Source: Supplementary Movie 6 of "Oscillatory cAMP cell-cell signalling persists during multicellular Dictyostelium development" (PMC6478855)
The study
The authors express an Epac1-based cAMP FRET sensor in the social amoeba Dictyostelium discoideum and film starving cells as they gather and form multicellular structures, in wild-type and mutant strains.

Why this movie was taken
It compares a mutant lacking RegA, a phosphodiesterase that breaks down cAMP inside cells, with its parent strain Ax2. It is a side-by-side composite of two films of streaming aggregates (about 8 h of development in the matching figure). The panels carry no labels; the description names regA- first and Ax2 second, so left is presumably regA- and right Ax2. Grey level shows the FRET ratio (465/525 nm emission); a higher ratio means more intracellular cAMP, so brighter should mean more cAMP, although no intensity scale is printed. Frames are 30 s apart, about 50 min in total; stated magnification 10x. No clock or scale bar is visible in the frames supplied.

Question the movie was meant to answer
How do the level of the cAMP signal and its changes over time and space compare between aggregating cells without RegA and their parent strain?

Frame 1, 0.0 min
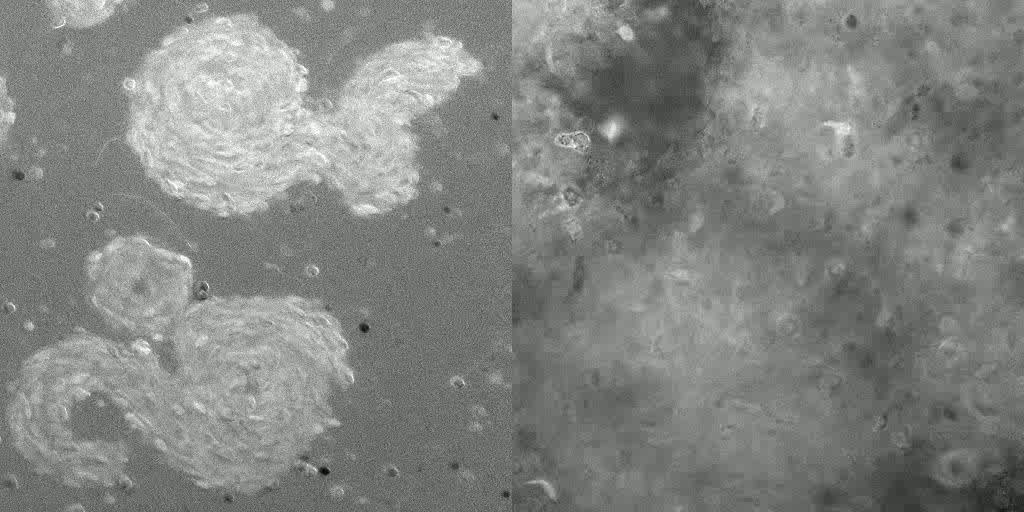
Starving Dictyostelium cells gather by relaying cAMP. A pulse binds the receptor cAR1, adenylyl cyclase ACA makes more cAMP inside the cell, some is secreted to excite neighbours, and the cells crawl toward the source. Secreted cAMP is cleared by an extracellular phosphodiesterase, while RegA breaks down the intracellular pool, which also controls PKA. In other work this synthesis, adaptation and breakdown yields pulses every few minutes that travel as waves. The Epac1 sensor asks whether cells lacking RegA can still bring cAMP down between pulses.

The presumed regA- cells have already collected into compact aggregates with sharp edges, leaving only scattered single cells outside. Elongated cells lie head to tail in concentric arcs, one group curling around an open centre, an arrangement that suggests rotational streaming, though one frame cannot show motion. Their FRET ratio is fairly uniform within each aggregate, with no obvious high or low band.

The presumed Ax2 cells form a broad, poorly resolved mass in which wide regions of higher ratio grade into lower ones. These could be phases of cAMP waves, or just differences in cell density or focus; only movement of the bands will decide. Without a shared intensity scale, brightness between strains cannot yet be compared.

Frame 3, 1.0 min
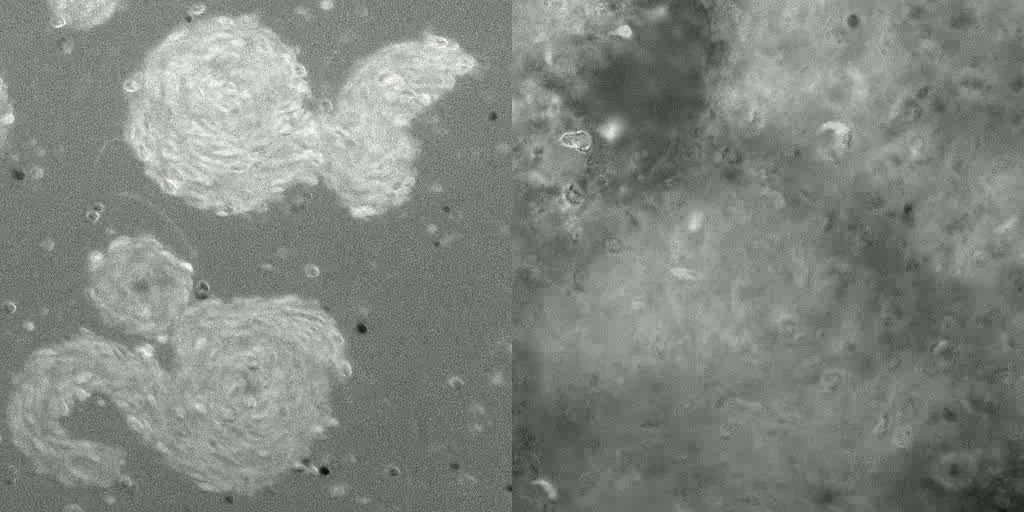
The presumed Ax2 mass now shows what a travelling cAMP wave should look like. The low-ratio trough beside the central high-ratio territory moves outward across the tissue, away from that centre, while a higher ratio fills in behind it and the ratio falls on its far side. Several rounded cells in its path barely move, so the shift is not explained by cells carrying the signal or by a fixed difference in density or focus. It is more likely that successive cells raise cAMP as the relayed pulse reaches them, and that cells ahead are still in the falling or low phase. One minute cannot give the period or show that the wave repeats.

The presumed regA- cells are already circulating: they creep clockwise round the upper aggregate and the small round one, and counterclockwise round the large lower one, by only a few degrees. The gap in the curled stream widens as its cells move on. No band as strong as the Ax2 trough crosses them, but one minute is too short to exclude a faint or slower oscillation.

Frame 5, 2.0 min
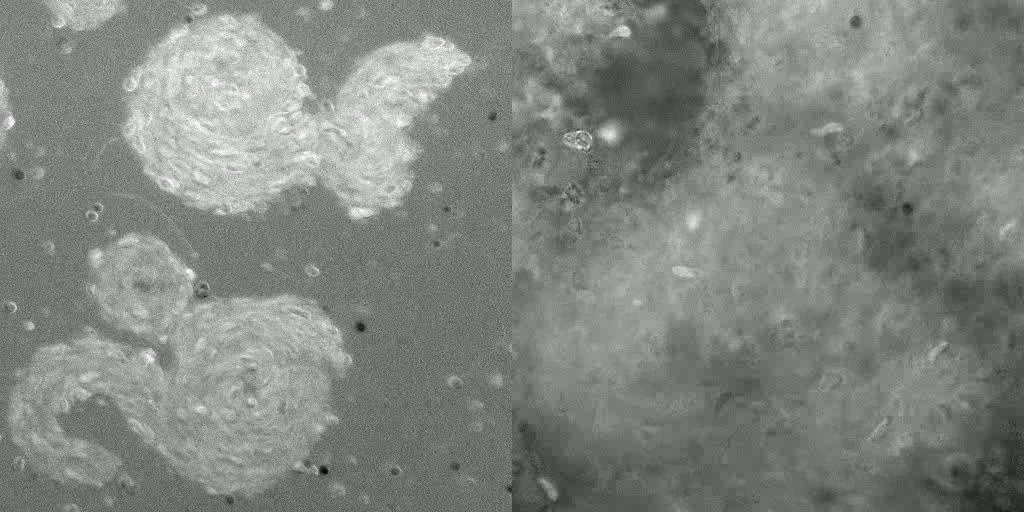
The presumed Ax2 cells keep passing the cAMP signal outward. The low-ratio trough beyond the central territory has deepened and shifted farther out, now reaching around a dark spot that stays in place. The ratio rises along the trough's inner side and falls in tissue ahead of it. On the opposite flank the high-ratio territory also spreads, confining the low phase toward the field's edge. Cells ahead are probably still clearing cAMP from an earlier pulse, while those behind have begun synthesis through ACA. A patchy drop within the central territory may mark RegA-dependent decline after the peak, but one minute is too short to tell. By contrast, the dark region near the larger rounded cells hardly moves, so it is more likely a fixed difference in cell density or focus than a wave phase.

The presumed regA- cells keep circling, clockwise in the upper and small aggregates and counterclockwise in the large lower one, at only a few degrees a minute. No band of Ax2 strength accompanies them. Any cAMP signal that guides the turning must be much fainter as displayed, and two minutes is less than one expected cycle, so its absence is not shown.

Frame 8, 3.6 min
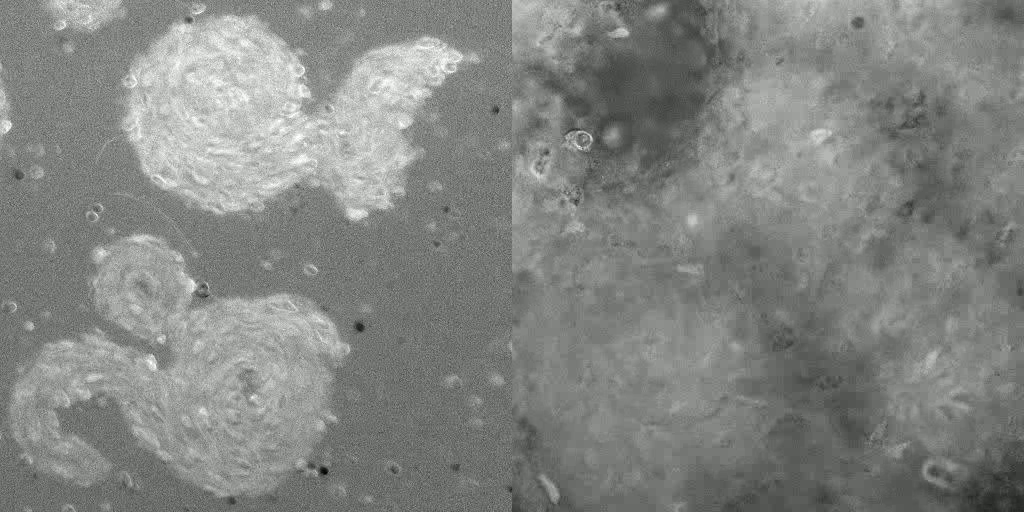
The presumed Ax2 cells have begun a second round of cAMP decline and recovery. The patchy drop seen earlier within the central high-ratio territory was its start: it has joined into a low-ratio band that travels outward along the first trough's general course, while its inner end hooks back into the territory and the ratio recovers behind it. The first trough has meanwhile moved on and thinned, so tissue toward the outer edge now brightens between the two lows. Cells are therefore clearing cAMP after a peak, probably through RegA together with secretion and pausing of ACA by adaptation, then becoming excitable again. No site has yet gone from low to low, so the period is still open. The dark region beside the rounded cells stays fixed, as expected of a non-signalling difference.

The presumed regA- cells go on rotating within their aggregates. Averaged round each large aggregate, their ratio also carries a very faint ripple, roughly a tenth of the Ax2 swing as displayed, which has passed through about one cycle while turning against the cells. One cycle of so weak a signal is suggestive only.

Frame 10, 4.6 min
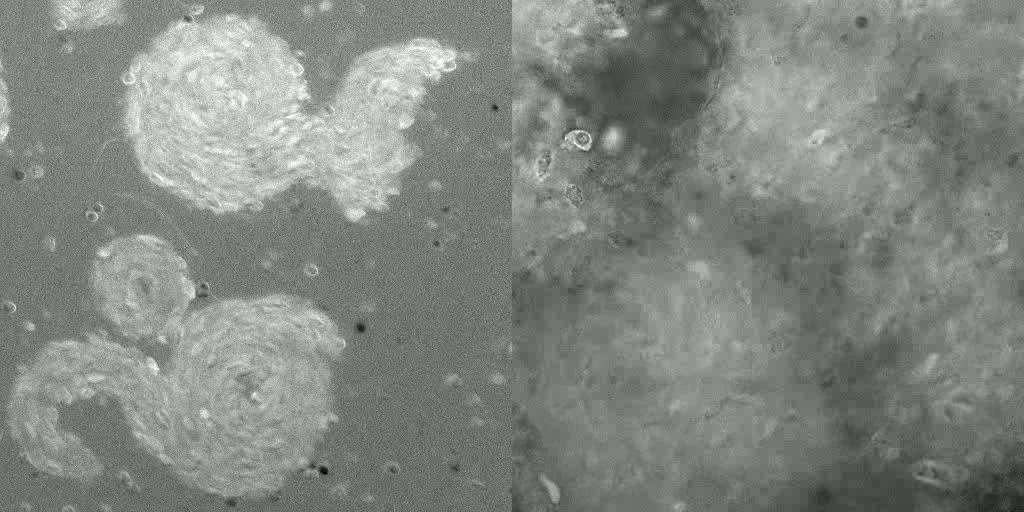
The presumed Ax2 cells carry the second low-cAMP phase farther outward while the cells behind it recover. The patchy low band has become a broad, continuous arc around the central high-ratio territory. Its inner edge brightens as tissue on its outer side dims, and textured spots in its path stay nearly in place. Cells therefore appear to change phase in turn rather than move with the band. Those inside the arc are probably making cAMP again as they respond to a new pulse. Those it now reaches are probably losing cAMP through RegA and secretion while ACA is adapted. The first trough has faded farther out, so this tissue is also returning to a higher ratio. A full cycle at one site is still needed to fix the period.

The presumed regA- cells keep turning within their aggregates, and the curled stream's tip draws back a little. The faint ripple continues to turn against them, now just past one cycle, so their ratio is probably not quite steady. It is too weak to see as a band like the one crossing the Ax2 tissue.

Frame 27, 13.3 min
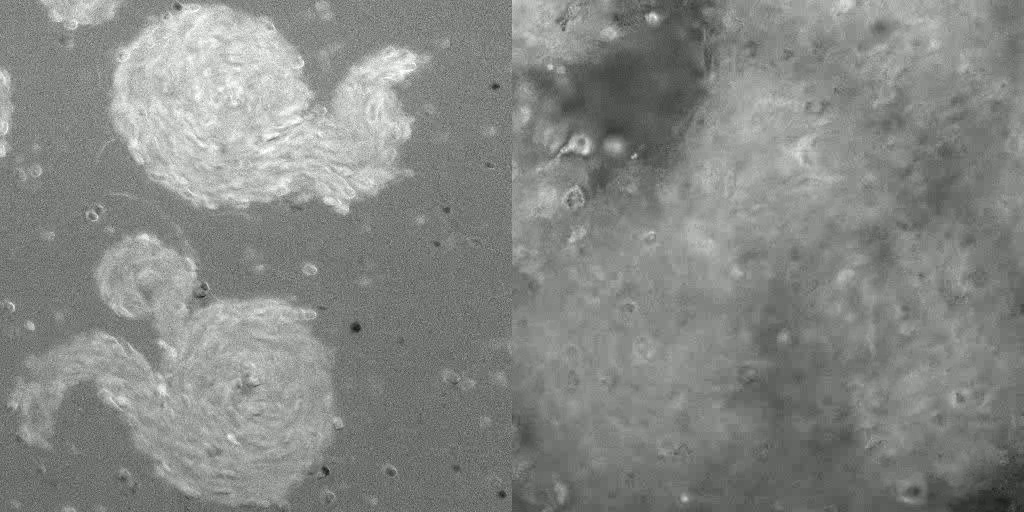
The presumed Ax2 cells keep repeating the cAMP cycle, and its geometry is now clear. A patch on the flank of the high-ratio territory is low near 3, 8 and 13 min, so one cycle takes about five minutes. Each low phase starts at the territory's far flank, as around 11 min, and its inner end swings counterclockwise round a fixed point within the territory while the rest of the arc sweeps outward. This is a rotating spiral rather than a set of rings. Synthesis by ACA, its adaptation and cAMP clearance, probably including RegA, are therefore still in balance.

The presumed regA- cells also oscillate, but faintly. In the lower mound a two-lobed ripple repeats about every 3.6 min and turns clockwise, against its counterclockwise cells. In the upper mound a single-lobed ripple of just over four minutes is giving way to a three-lobed one of under three minutes, turning counterclockwise against clockwise cells. A pattern carried by the cells would turn with them, so this is probably a cAMP wave, and cells crawling into oncoming waves are what chemotaxis predicts. Meanwhile the small round aggregate joins its large neighbour through a neck of cells, and the curled stream and the upper side arm thin.

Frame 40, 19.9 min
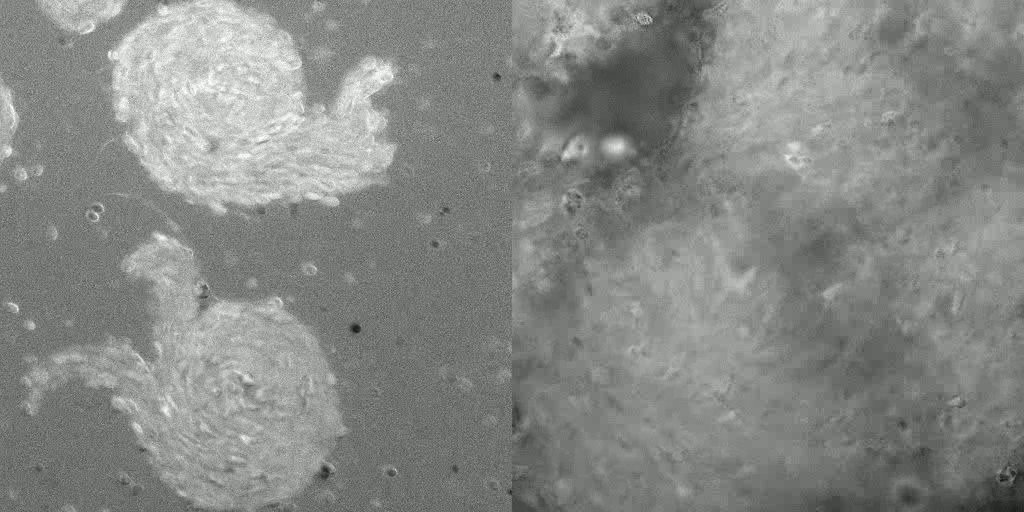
The presumed Ax2 cells have gone through at least one more full cAMP cycle without visible weakening. The low-phase arc at 19.9 min has almost reached the position it held at 15.3 min, so the period is slightly under five minutes. Between them, the first trough passed outward and the ratio recovered, then the next low phase appeared along the lower margin and swung counterclockwise around the same core. One bright cell elongated and crept inward, against the wave's outward travel, as expected of chemotaxis toward the source.

The presumed regA- cells keep consolidating while a weak wave runs through them. In the upper mound three lobes now turn steadily against the cells, passing each point about every three minutes; the lower mound still carries a two-lobed ripple of about 3.5 min with a three-lobed one emerging. The swing is only about a fifth of the Ax2 one as displayed. Cells without RegA can therefore still raise and lower cAMP together, probably by secretion, ACA adaptation and remaining phosphodiesterase, though the fall may be shallow. The small aggregate has lost its round form and become an arm joined to its large neighbour, while the curled stream and upper side arm draw in.

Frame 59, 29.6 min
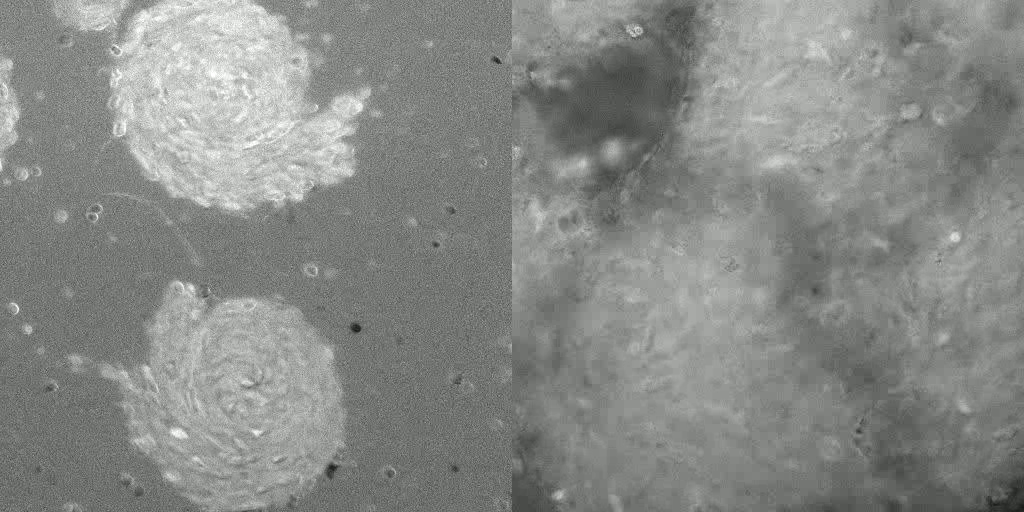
The presumed Ax2 cells have kept the cAMP relay running through roughly two more cycles, with little loss of contrast. The low-phase arc beside the lower high-ratio territory at 25 min recovers by about 27 min and is back near the same place at 29.6 min, and over the last several cycles the period averages about 4.8 min, slightly shorter than at the start. Between those passes, the next low phase begins along the territory's lower margin near 26 min, then swings around its flank. The wave keeps turning round one core that hardly drifts. It probably re-excites cells as they recover from ACA adaptation and clear cAMP, so it could sustain itself without a separate pacemaker.

The presumed regA- cells have pulled most of their streams into the mounds. One arm of the lower aggregate has dwindled to a thin file of cells, its other arm is shorter, and the upper aggregate's tail has retracted. In both mounds the faint wave is now mainly three-lobed, passing each point about every three minutes and still turning against the cells. Having several arms probably explains this short interval, since three crests pass in one turn of about nine minutes. Streams are thus gathered into mounds that signal weakly rather than into silent ones.

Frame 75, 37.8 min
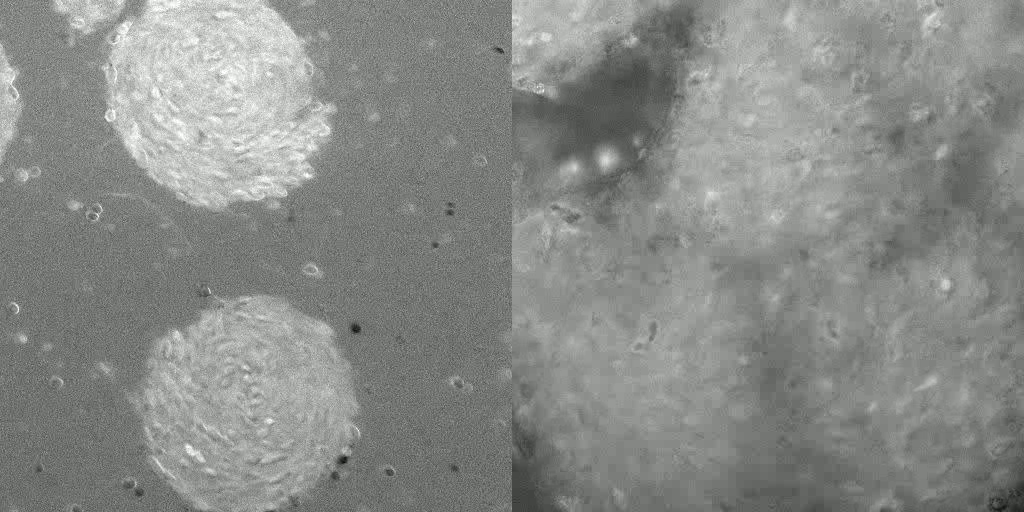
The presumed Ax2 tissue keeps circulating cAMP phases: the low phase beside the lower high-ratio territory at 33.2 min has a counterpart in much the same place at 37.8 min, in keeping with a period just under five minutes. Between them, that trough moves outward and the ratio recovers behind it. A new low phase then appears along the territory's lower margin near 35.7 min and swings around to the same flank. An elongated bright cell nearby barely moves as the phases change, again consistent with relay. The swing between high and low is slowly shrinking, by roughly a sixth since the start, while the tissue brightens overall; cells may clear cAMP less fully, but thickening or focus could do the same.

The presumed regA- mounds have become almost circular. The upper arm has shrunk to a notch, and the lower mound has absorbed its side arms. Their cells still circle at about 3 to 5 degrees a minute, clockwise in the upper mound and counterclockwise in the lower. The three-lobed cAMP ripple turns the other way about ten times faster. Cells heading into oncoming waves fit chemotaxis, so these weak waves probably help to drive the rotation, perhaps with adhesion and contact guidance.

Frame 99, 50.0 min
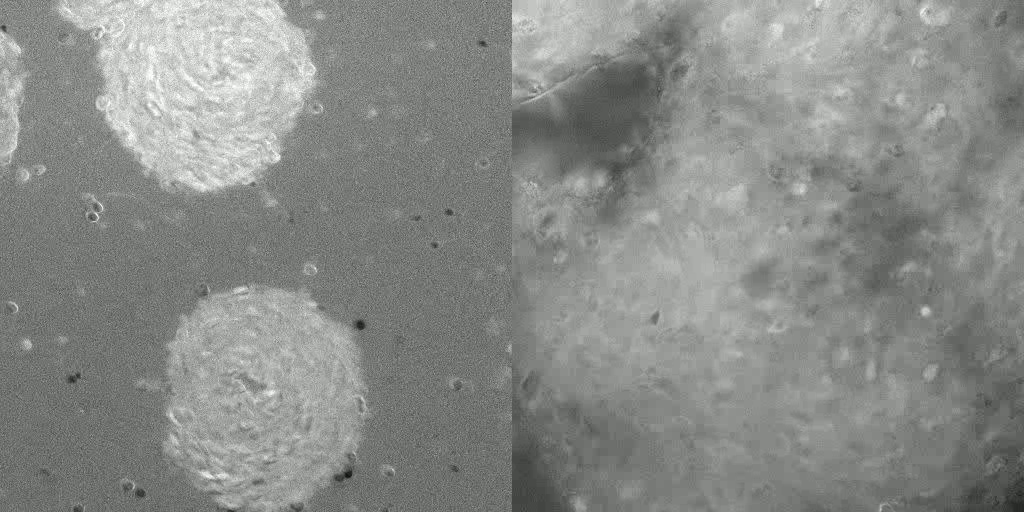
The presumed Ax2 tissue is still relaying cAMP at the end of the movie. A low phase starts along the lower margin near 46 min, sweeps round the high-ratio territory to its outer flank by 49 min, and gives way to recovery by 50 min, when the pattern closely resembles 45.4 min. The period is therefore still a little under five minutes. The swing has fallen to about four fifths of its starting size, so the wave is regular but shallower as displayed. Where the arc meets the tissue beside the dark gap it now breaks, leaving a separate low patch; cells there had been cycling slightly faster, which could split the wave. A small dark patch on the territory's flank persists through the cycle, so it is probably a density or focus difference.

The presumed regA- mounds keep compacting: the lower one narrows, the upper one's protruding shoulder is drawn in, and a small neighbour now appears joined to it. The three-lobed ripple continues in the lower mound at about three minutes but weakens and loses regularity in the upper one. Loss of RegA therefore leaves a weak, rapid oscillation rather than none. Without a shared scale, whether regA- cells hold a higher level remains open.

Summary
Starving Dictyostelium cells relay cAMP. Receptor stimulation drives synthesis by ACA, secreted cAMP excites neighbours, and adaptation and breakdown then reset each cell. In the presumed Ax2 tissue this cycle runs throughout as a rotating spiral. Low-ratio troughs sweep outward from a high-ratio territory between 0 and 4.6 min while spots in their path barely move, so phase passes from cell to cell. The wave's inner end turns counterclockwise round one core that hardly drifts. The period shortens slightly, from about 5.0 to 4.8 min, and the swing falls by about a fifth over the movie.

The presumed regA- cells gather into rotating mounds. Their cells circle from the first minutes, clockwise in the upper mound and counterclockwise in the lower, at about 3 to 5 degrees a minute. The small round aggregate joins its large neighbour by 13.3 min, most streams are absorbed by 29.6 min, and the mounds are nearly circular by 37.8 min. A faint ratio wave turns in each mound, opposite to the cells and about ten times faster once it has three lobes. It starts with one or two lobes and a period of about 3.6 to 4.4 min. It becomes mainly three-lobed, at 2.8 to 3 min, after about 9 min in the upper mound and 20 min in the lower. In the upper mound it fades toward the end.

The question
For time and space the movie answers well. Ax2 cells make large, slow waves that cross the whole field; regA- mounds make small, fast, multi-armed ones, with a swing about a fifth of the Ax2 swing or less as displayed. RegA is therefore not needed for oscillation itself, but its loss goes with a shallow one. In other work, cAMP scarcely oscillated in regA- suspensions and was about threefold higher on average (PMC555953). Two limits matter. The panels may be scaled differently, so the amplitude ratio is approximate and the mean level is not decided, although the regA- mounds often look brighter. The regA- cells are also further on, in compact mounds; wild-type loose mounds elsewhere oscillate about every 2.5 min (PMC6345914), and Ax2 cells in another movie of this paper speed up from about 7 to 3 min as they aggregate, although the temperature was also raised. The shorter period may thus reflect stage rather than genotype. Strain identity rests on panel order, and there is one field per strain.

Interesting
First, waves and cells counter-rotate in both regA- mounds, although the two mounds turn in opposite senses. A pattern carried by moving cells would turn with them, so this is probably a true cAMP wave guiding chemotaxis into it. I am confident of the opposite directions, less so that the ripple is purely cAMP rather than partly cell shape. Film the mounds with a cAMP-insensitive sensor, then block ACA with caffeine and ask whether rotation stops.

Second, each regA- mound gains wave arms and shortens its period. With three arms a point sees a crest every 3 min although one full turn takes about 9 min. Shallow cAMP peaks might shorten the refractory time and let several arms fit. I am moderately sure of the arm count and unsure of the cause. Compare Ax2 mounds of the same size and age.

Third, the Ax2 spiral speeds up slightly as its swing shrinks. Elsewhere the spiral rotation period falls from about 5.5 to 3.5 min as aggregation starts (PMC10027319), so this may be an early part of that change. Thickening or focus could cause the loss of contrast. Longer filming with calibrated ratios would separate them.

